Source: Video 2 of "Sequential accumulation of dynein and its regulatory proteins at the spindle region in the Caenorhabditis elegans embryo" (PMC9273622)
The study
The authors film fluorescently tagged dynein and several of its regulatory proteins in living early embryos around nuclear envelope breakdown (NEBD) and spindle formation, and measure where and when each protein is found.

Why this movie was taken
Microtubules fill the spindle region, so it is hard to tell whether a protein there is bound to them. One-cell embryos were therefore filmed in 10 µg/mL nocodazole, which depolymerises microtubules. Five embryos are shown, labelled DHC-1 (dynein heavy chain, GFP), DNC-1 (dynactin p150), LIS-1, NUD-2 and LIN-5 (these four mNeonGreen), all tagged at the endogenous locus. Each has two greyscale images: left, the labelled protein; right, apparently mCherry-HIS-58 (histone, marks chromosomes; loss of its diffuse nuclear signal was used to judge NEBD). Single confocal plane; anterior is left in the matching figure. Methods give 10 s intervals; playback 100 × real time; no clock is printed. Some panels are black by the last frame. Scale bars 10 µm.

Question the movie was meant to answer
Without microtubules, where does each protein localise over time, relative to the nuclear region and chromosomes?

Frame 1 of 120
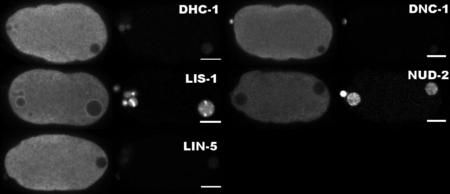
These are five one-cell embryos, each carrying one tagged member of the dynein machinery: the motor itself (DHC-1), its activator dynactin (DNC-1), its regulators LIS-1 and NUD-2, or LIN-5, which is known to anchor dynein at the cortex. Normally, microtubules from the sperm-derived centrosomes let dynein draw the oocyte pronucleus to the sperm pronucleus; after NEBD the same machinery helps build and position the spindle. Nocodazole removes those tracks, so any protein that still gathers around the chromosomes must be held there by something else.

All five embryos appear to be before NEBD. The nuclei exclude the tagged proteins and stand out as dark discs in evenly filled cytoplasm, so the envelopes are still barriers. LIS-1 also forms a thin rim around its nuclei, which suggests a pool at the nuclear envelope. Pronuclei lie far apart near opposite poles where both are visible. Early embryos with intact microtubules start the same way, so this alone does not show failed migration; it is more telling in the LIS-1 embryo, whose large, clumpy nucleus suggests a later stage. Several small anterior nuclei in the LIS-1 embryo, and probably the DHC-1 embryo, may reflect maternal chromosomes scattered by a disrupted meiotic spindle. HIS-58 is clumpy in the LIS-1 and NUD-2 nuclei, consistent with condensing chromatin; it is too dim to stage the others. The bright histone spot outside the NUD-2 pronucleus is probably a polar body.

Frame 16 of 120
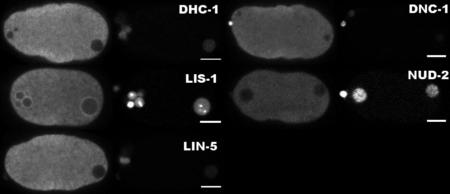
All five embryos still keep their tagged protein below the cytoplasmic level in every nucleus in focus, but the LIS-1 posterior pronucleus is starting to give way. In the last 30 s its diffuse HIS-58 begins to fall and LIS-1 inside rises slightly, from about half to 0.6 of the cytoplasmic level, so its envelope is probably becoming leaky. LIS-1 is the only one with a distinct envelope rim, which brightens around this pronucleus and is now clear around the small anterior nuclei too. This strengthens the case for an envelope pool that does not need a dense microtubule array. The LIN-5 posterior pronucleus may swell slightly, as expected with continued import.

The pronuclei remain far apart. The NUD-2 anterior pronucleus moves about 3 µm inward, away from the polar body, as the pinched anterior end rounds up. Cortical contraction and cytoplasmic flow probably push it, since actomyosin still works in nocodazole, though a few surviving microtubules could contribute. The DHC-1 cortex likewise indents and then relaxes. The DNC-1 posterior pronucleus looks smaller and fainter, probably because it is leaving the focal plane; its histone signal is too dim to judge NEBD.

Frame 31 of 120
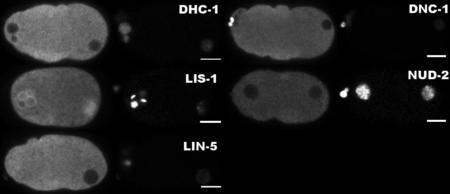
The LIS-1 embryo's posterior pronucleus loses its barrier first. Its diffuse HIS-58 signal halves within about 30 s of the last note, leaving separate condensed chromosomes, and LIS-1 rises inside to match the cytoplasm some 20 s later while its rim persists, as if the envelope became leaky before its membranes dispersed. Over the next minute and a half LIS-1 exceeds the cytoplasmic level by well over half. Simple mixing would only equalise it, and crowding effects can concentrate even inert molecules in the former nuclear volume (in oocytes, PMC11222656), but usually only modestly. LIS-1 is therefore probably also retained there, without a dense microtubule array. It fills a broad, shrinking region rather than outlining chromosomes.

The anterior nuclei lag by over a minute: LIS-1 brightens around them and begins to enter some, where HIS-58 is now compact bars. Posterior-first NEBD fits other work in which pore disassembly starts near the centrosomes and Aurora A contributes (PMC10355831), since the centrosomes come with the sperm pronucleus.

DHC-1, DNC-1, NUD-2 and LIN-5 remain excluded from their nuclei, so they cannot yet be compared with LIS-1. The DNC-1 pronucleus is distinct again, supporting focal drift. NUD-2 chromatin grows clumpier, and the NUD-2 and LIN-5 posterior pronuclei move a few micrometres inward, probably with cortical contraction and flow.

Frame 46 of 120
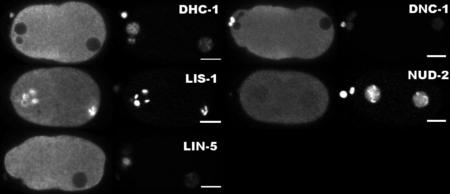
LIS-1 now concentrates on the chromosomes themselves. At the posterior site, its broad patch shrinks over two and a half minutes to a small bright focus matching the compact HIS-58 figure. Most anterior nuclei follow, filling with LIS-1 before it resolves into spots over their chromosomes. One small anterior nucleus, with the brightest and roundest HIS-58, still shows a LIS-1 ring around a darker centre, so its breakdown or docking is delayed. Elsewhere the broad region noted earlier was a transitional stage. Kinetochores are the likely docking site: in this embryo they recruit dynein, LIS-1 and dynactin (PMC5818066), and without microtubules they remain unattached.

NUD-2 enters both pronuclei gradually, until they barely stand out from the cytoplasm. HIS-58 stays crisp and round with its diffuse haze, so a focus shift is unlikely and NUD-2 enters before full NEBD. The same happens in embryos with intact microtubules, where NUD-2 becomes enriched in pronuclei just before NEBD (PMC5818066). It is not yet enriched on chromatin.

DHC-1, DNC-1 and LIN-5 remain excluded, although DHC-1 chromatin is becoming clumpier. The NUD-2 pronuclei come about 8 µm closer as the anterior end rounds up, probably through cortical flow and shape change.

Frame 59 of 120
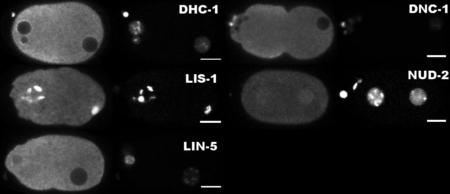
NUD-2 now rises above the cytoplasmic level inside the NUD-2 posterior pronucleus, to about 1.3 times, and more faintly in the anterior one. Over about two minutes these pronuclei go from barely dark, to invisible, to slightly bright. HIS-58 keeps its round outline and diffuse haze as the chromatin coarsens, so NEBD still appears not to have happened. Leakage alone would stop at equality, so NUD-2 is probably imported or retained inside. It fills the nucleus rather than marking chromosomes.

LIS-1 stays on most condensed chromosomes for the whole interval, which points to stable docking with microtubules depolymerised. Docking is uneven, though: the anterior mass with the brightest HIS-58 carries clearly less LIS-1 than its smaller neighbours, so LIS-1 does not simply follow the amount of chromatin. That embryo's cortex becomes ruffled in the last minute, nearly six minutes after its posterior NEBD. In C. elegans checkpoint assays such renewed contractility is used to mark the end of the mitotic delay (PMC13104992), so mitotic exit may be beginning.

DHC-1, DNC-1 and LIN-5 remain excluded from the large nuclei, although DHC-1 chromatin condenses further. The DNC-1 embryo's furrow deepens while its posterior nucleus is still intact, so it is probably a pseudocleavage furrow rather than cytokinesis. The LIN-5 anterior nucleus comes into focus, so its weak exclusion cannot be read as LIN-5 entry.

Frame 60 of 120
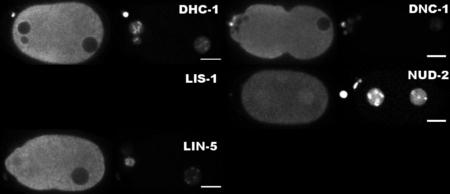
The LIS-1 recording ends here: both of its panels go black within one 10 s interval, so the loss of signal is not LIS-1 leaving the chromosomes. In its last view LIS-1 was still bright on compact chromosomes at both ends of the embryo, almost seven minutes after the posterior nucleus lost its HIS-58 haze. In embryos with intact microtubules, NEBD to sister separation takes only about 200 s (PMC5818066). LIS-1 has therefore outstayed the normal length of mitosis, as expected if unattached kinetochores, the probable docking site, persist and delay exit through the spindle checkpoint. The ruffled cortex hints that exit had begun, but any release of LIS-1 is unseen.

The other four embryos do not visibly change in these 10 s. NUD-2 remains slightly above the cytoplasmic level in its posterior nucleus, where HIS-58 is still round and hazy. DHC-1, DNC-1 and LIN-5 are still kept out of their large nuclei, so whether they join chromosomes as LIS-1 did remains open until their envelopes break down.

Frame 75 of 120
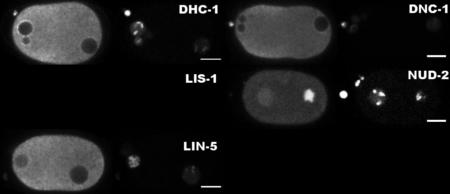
NUD-2 now accumulates strongly in the former nuclear space as its posterior pronucleus undergoes NEBD. HIS-58 haze drains away about 30–50 s after the last note, and NUD-2 then climbs for over a minute to about four times the cytoplasmic level while its region contracts into an irregular bright patch around the gathering chromosomes. The modest NUD-2 enrichment thus began before NEBD, while most of the rise follows it. As with LIS-1, a broad phase precedes concentration near chromosomes, so a dense microtubule array seems unnecessary for retention. Kinetochores may hold part of this pool, since NUD-2 is recruited there by HCP-1 and HCP-2 (PMC5818066), but the patch is still wider than the chromatin. The anterior pronucleus loses most of its haze about 100 s later, with NUD-2 only modestly raised so far, repeating the posterior-first order.

DHC-1 gains a rim around its large anterior nucleus early in this interval as HIS-58 condenses into bars, so LIS-1 is no longer alone there. Envelope anchors such as ZYG-12, known to bind dynein, could recruit it. The DHC-1 posterior pronucleus starts NEBD at the very end: its HIS-58 haze falls by more than half in the last 40 s, yet DHC-1 stays excluded, so the smaller histone escapes before the motor complex can enter. DNC-1 and LIN-5 are also still excluded. The DNC-1 furrow relaxes, as expected of pseudocleavage.

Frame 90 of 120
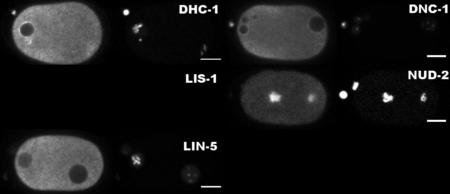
DHC-1 now enters its posterior nuclear space, well after that pronucleus began to break down. The last HIS-58 haze disappears within about 30 s, but DHC-1 takes nearly two more minutes to fill the shrinking, irregular dark area, perhaps because remaining membranes slow this very large complex. It reaches about the cytoplasmic level, with only faint enrichment near the chromosomes, so it has not matched the strong buildup of NUD-2. The smaller anterior nucleus fills and becomes a small bright patch, while the larger keeps its DHC-1 rim and dark interior.

NUD-2 repeats its sequence at the anterior site, rising steeply and contracting over the gathering chromosomes. The posterior NUD-2 patch shrinks, then more than halves in the last 40 s while its chromosomes stay compact and nearly as bright, so it is probably being released rather than drifting out of focus. The posterior site lost its barrier first and now loses NUD-2 first, about four minutes after its own NEBD, while the anterior patch is still near its peak. The embryo's outline stays smooth, so this release precedes any visible cortical contraction.

DNC-1 and LIN-5 remain excluded, although LIN-5 anterior chromatin condenses further and the DNC-1 posterior HIS-58 haze begins to fade.

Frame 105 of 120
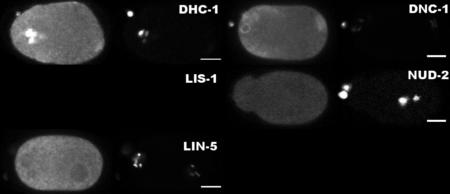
DHC-1 now concentrates strongly on chromosomes without microtubules, so its weak enrichment last time was only an early stage. The posterior patch brightens to about twice the cytoplasmic level and condenses over HIS-58 within about 100 s. The large anterior nucleus loses its rim, fills, then resolves into bright clusters over its chromosomes. The posterior signal later fades together with HIS-58, so those chromosomes probably left the focal plane as the embryo began to change shape.

DNC-1 forms envelope rims as its posterior HIS-58 haze drains, and these sharpen afterwards. It matches the cytoplasm there only about 100 s after the haze has half gone, then exceeds it by some 40%. One anterior nucleus still has a rim, while its neighbours have filled. DNC-1 thus follows the slow entry of DHC-1, as expected if large complexes pass late.

NUD-2 leaves compact chromosomes at the anterior site too: the patch disappears in about a minute and a half while HIS-58 stays bright, and the posterior chromosomes return to focus without NUD-2. This supports release. The anterior site follows the posterior one by roughly a minute, about as its NEBD did, so each site may keep its own clock. An anterior constriction appears after the posterior loss and deepens as the anterior patch fades, while the chromosome masses approach, so mitotic exit with cortical contraction is likely under way.

LIN-5 begins to enter as its posterior haze drains, nearly equalising, with no rim or chromosome enrichment yet.

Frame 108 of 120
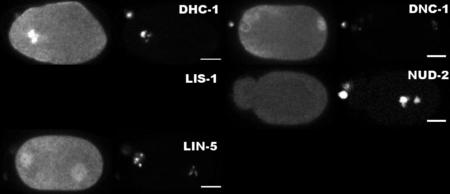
LIN-5 switches from being excluded to accumulating in the former nuclear spaces within 30 s. It equalises with the cytoplasm in the first 10 s, then rises to about 1.5 times at the anterior and posterior sites almost together, without the clear posterior-first lag of the LIS-1 and NUD-2 embryos. Mixing through an open envelope would stop at equality, so LIN-5 is either bound in the nuclear region or concentrated there because membranes around that region keep crowding material out. In other work, free tubulin and even a non-binding GFP tetramer concentrate in the nuclear volume of oocytes, tubulin also in nocodazole (PMC11222656). LIN-5 fills a broad area, with small darker gaps in the anterior patch, rather than marking the condensed chromosomes, which suits either explanation.

DNC-1 strengthens in its posterior nuclear region, while an anterior nucleus keeps its rim and is still unfilled. DHC-1 stays on the anterior chromosomes, consistent with stable docking. NUD-2 remains absent from its compact chromosomes as the anterior constriction pinches further, so its loss is sustained.

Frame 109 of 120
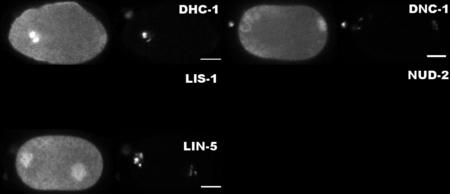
The NUD-2 recording ends here, with both panels going black within one 10 s interval, so this is not a further loss of protein. In its last view NUD-2 was absent from two chromosome masses that were still compact. Its release therefore came before any visible decondensation. Mitotic exit remains a plausible cause, but this embryo was not followed long enough to show chromatin decondensing or nuclei re-forming.

LIN-5 keeps accumulating at both nuclear sites, and its patches stand out more clearly than 10 s ago. They remain much broader than the separate condensed chromosomes, which still favours retention throughout the nuclear region over docking on chromosomes.

DNC-1 remains enriched in its posterior nuclear region, while the anterior nucleus keeps its rim around a darker interior, so the two sites are still out of step. DHC-1 stays concentrated on the anterior chromosomes, with no sign yet of the release seen for NUD-2.

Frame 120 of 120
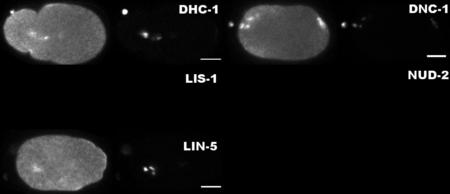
DHC-1 begins to leave the anterior chromosomes. Its clusters stay bright for the first 40 s or so, then fade with increasing speed, and by the end have lost roughly 40% of their excess over the cytoplasm. HIS-58 stays compact and in focus, dimming only slightly, so partial release is likelier than focal drift, but a clear pool remains. An anterior constriction deepens from both sides as this happens. In C. elegans checkpoint assays, such contractility marks the end of the mitotic delay (PMC13104992), so the fading fits mitotic exit, perhaps through kinetochore disassembly. NUD-2 left its chromosomes over a similar period of cortical contraction, but began earlier at one site, so contraction is unlikely to cause release.

DNC-1 completes the sequence DHC-1 showed: its anterior rim fills and resolves into bright spots over the chromosomes, and its posterior patch narrows to a bright band near HIS-58.

LIN-5's broad retention is short-lived. It peaks at nearly twice the cytoplasmic level, then its posterior patch fades over about 90 s, at first with HIS-58 still in focus and later as both leave the plane. The anterior patch instead shrinks onto the chromosomes and stays bright. LIN-5 also brightens along the ruffled posterior cortex in the last 40–50 s, about three minutes after its nucleus lost the HIS-58 haze. That is near the normal time of anaphase, consistent with its known anchoring role then, though membrane folding could exaggerate it. The movie ends before chromatin visibly decondenses.

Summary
Dynein and its regulators normally use microtubules to bring the pronuclei together and help build the spindle. With microtubules depolymerised, pronuclear migration failed, but nuclei still broke down and chromosomes condensed. Early on, intact envelopes excluded all five proteins. The recordings began at different cell-cycle stages, so entry is best timed against each posterior nucleus's own loss of half its HIS-58 haze. NUD-2 equalised with the cytoplasm about 2.5 min before this, LIS-1 within half a minute after, LIN-5 about 40 s after, DNC-1 about 100 s after, and DHC-1 about 2.5 min after. Embryos with intact microtubules in the companion movie show a similar order, with shorter delays for DNC-1 and DHC-1. LIS-1 stayed on chromosomes to the end of its record, almost 7 min after posterior NEBD. NUD-2 left compact chromosomes about 4 min after NEBD at each site. DHC-1 was only fading at the end, and DNC-1 was still enriched. LIN-5 filled a broad region, then faded posteriorly and shrank onto the anterior chromosomes.

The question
Without a dense microtubule array, all five proteins gather in the former nuclear region. LIS-1 (frames 18–59), DHC-1 (62–120) and DNC-1 (93–120) mark the envelope, fill the nuclear space, then concentrate on chromosomes, LIS-1 least on the brightest anterior mass. NUD-2 fills nuclei and contracts around chromosomes before release (46–105). LIN-5 fills a broad area (106–113), then persists mainly over anterior chromosomes (120). Broad enrichment alone does not prove binding: in the study's companion movie of embryos with intact microtubules, inert dextrans rise 10–30% above the cytoplasm after NEBD. All five proteins here exceed that, and concentration on chromosomes is stronger evidence of docking. The docking site is only partly answered: there is one embryo per protein, one focal plane, no kinetochore or membrane marker, and no tubulin marker to exclude residual microtubules. LIS-1 release was not filmed.

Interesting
1. NUD-2 enters and exceeds the cytoplasmic level while HIS-58 haze persists (frames 46–62). It does so with intact microtubules too, and other work reports the same enrichment just before NEBD (PMC5818066). A 40 kDa dextran stays below the cytoplasmic level until the haze starts to drain, so simple leakage is unlikely; regulated import or nuclear binding is probable. Fairly confident it is real, unsure of the mechanism. Test: mutate any import signal, or film NUD-2 with a nucleoporin.

2. NUD-2 leaves posterior chromosomes first and anterior ones about a minute later, repeating the NEBD order, and the posterior loss precedes visible cortical contraction (frames 86–103). DHC-1 fades during contraction (113–120), yet LIS-1 stays bright as its cortex ruffles (53–59). Release may follow each chromosome set's own clock rather than one cell-wide switch. Moderately confident of the order, from one embryo. Test: add kinetochore and cyclin B reporters, and block anaphase-promoting complex activity.

3. Posterior nuclei lose their barrier before anterior ones in several embryos, whereas LIN-5 fills both sites almost together. The order is also seen in untreated LIS-1 and NUD-2 embryos with touching pronuclei, so separation does not create it. Centrosomes near the sperm pronucleus could, since pore disassembly begins beside them and Aurora A contributes (PMC10355831). Confident of the lag, unsure of the cause. Test: deplete AIR-1 or ablate centrosomes, with volume imaging.

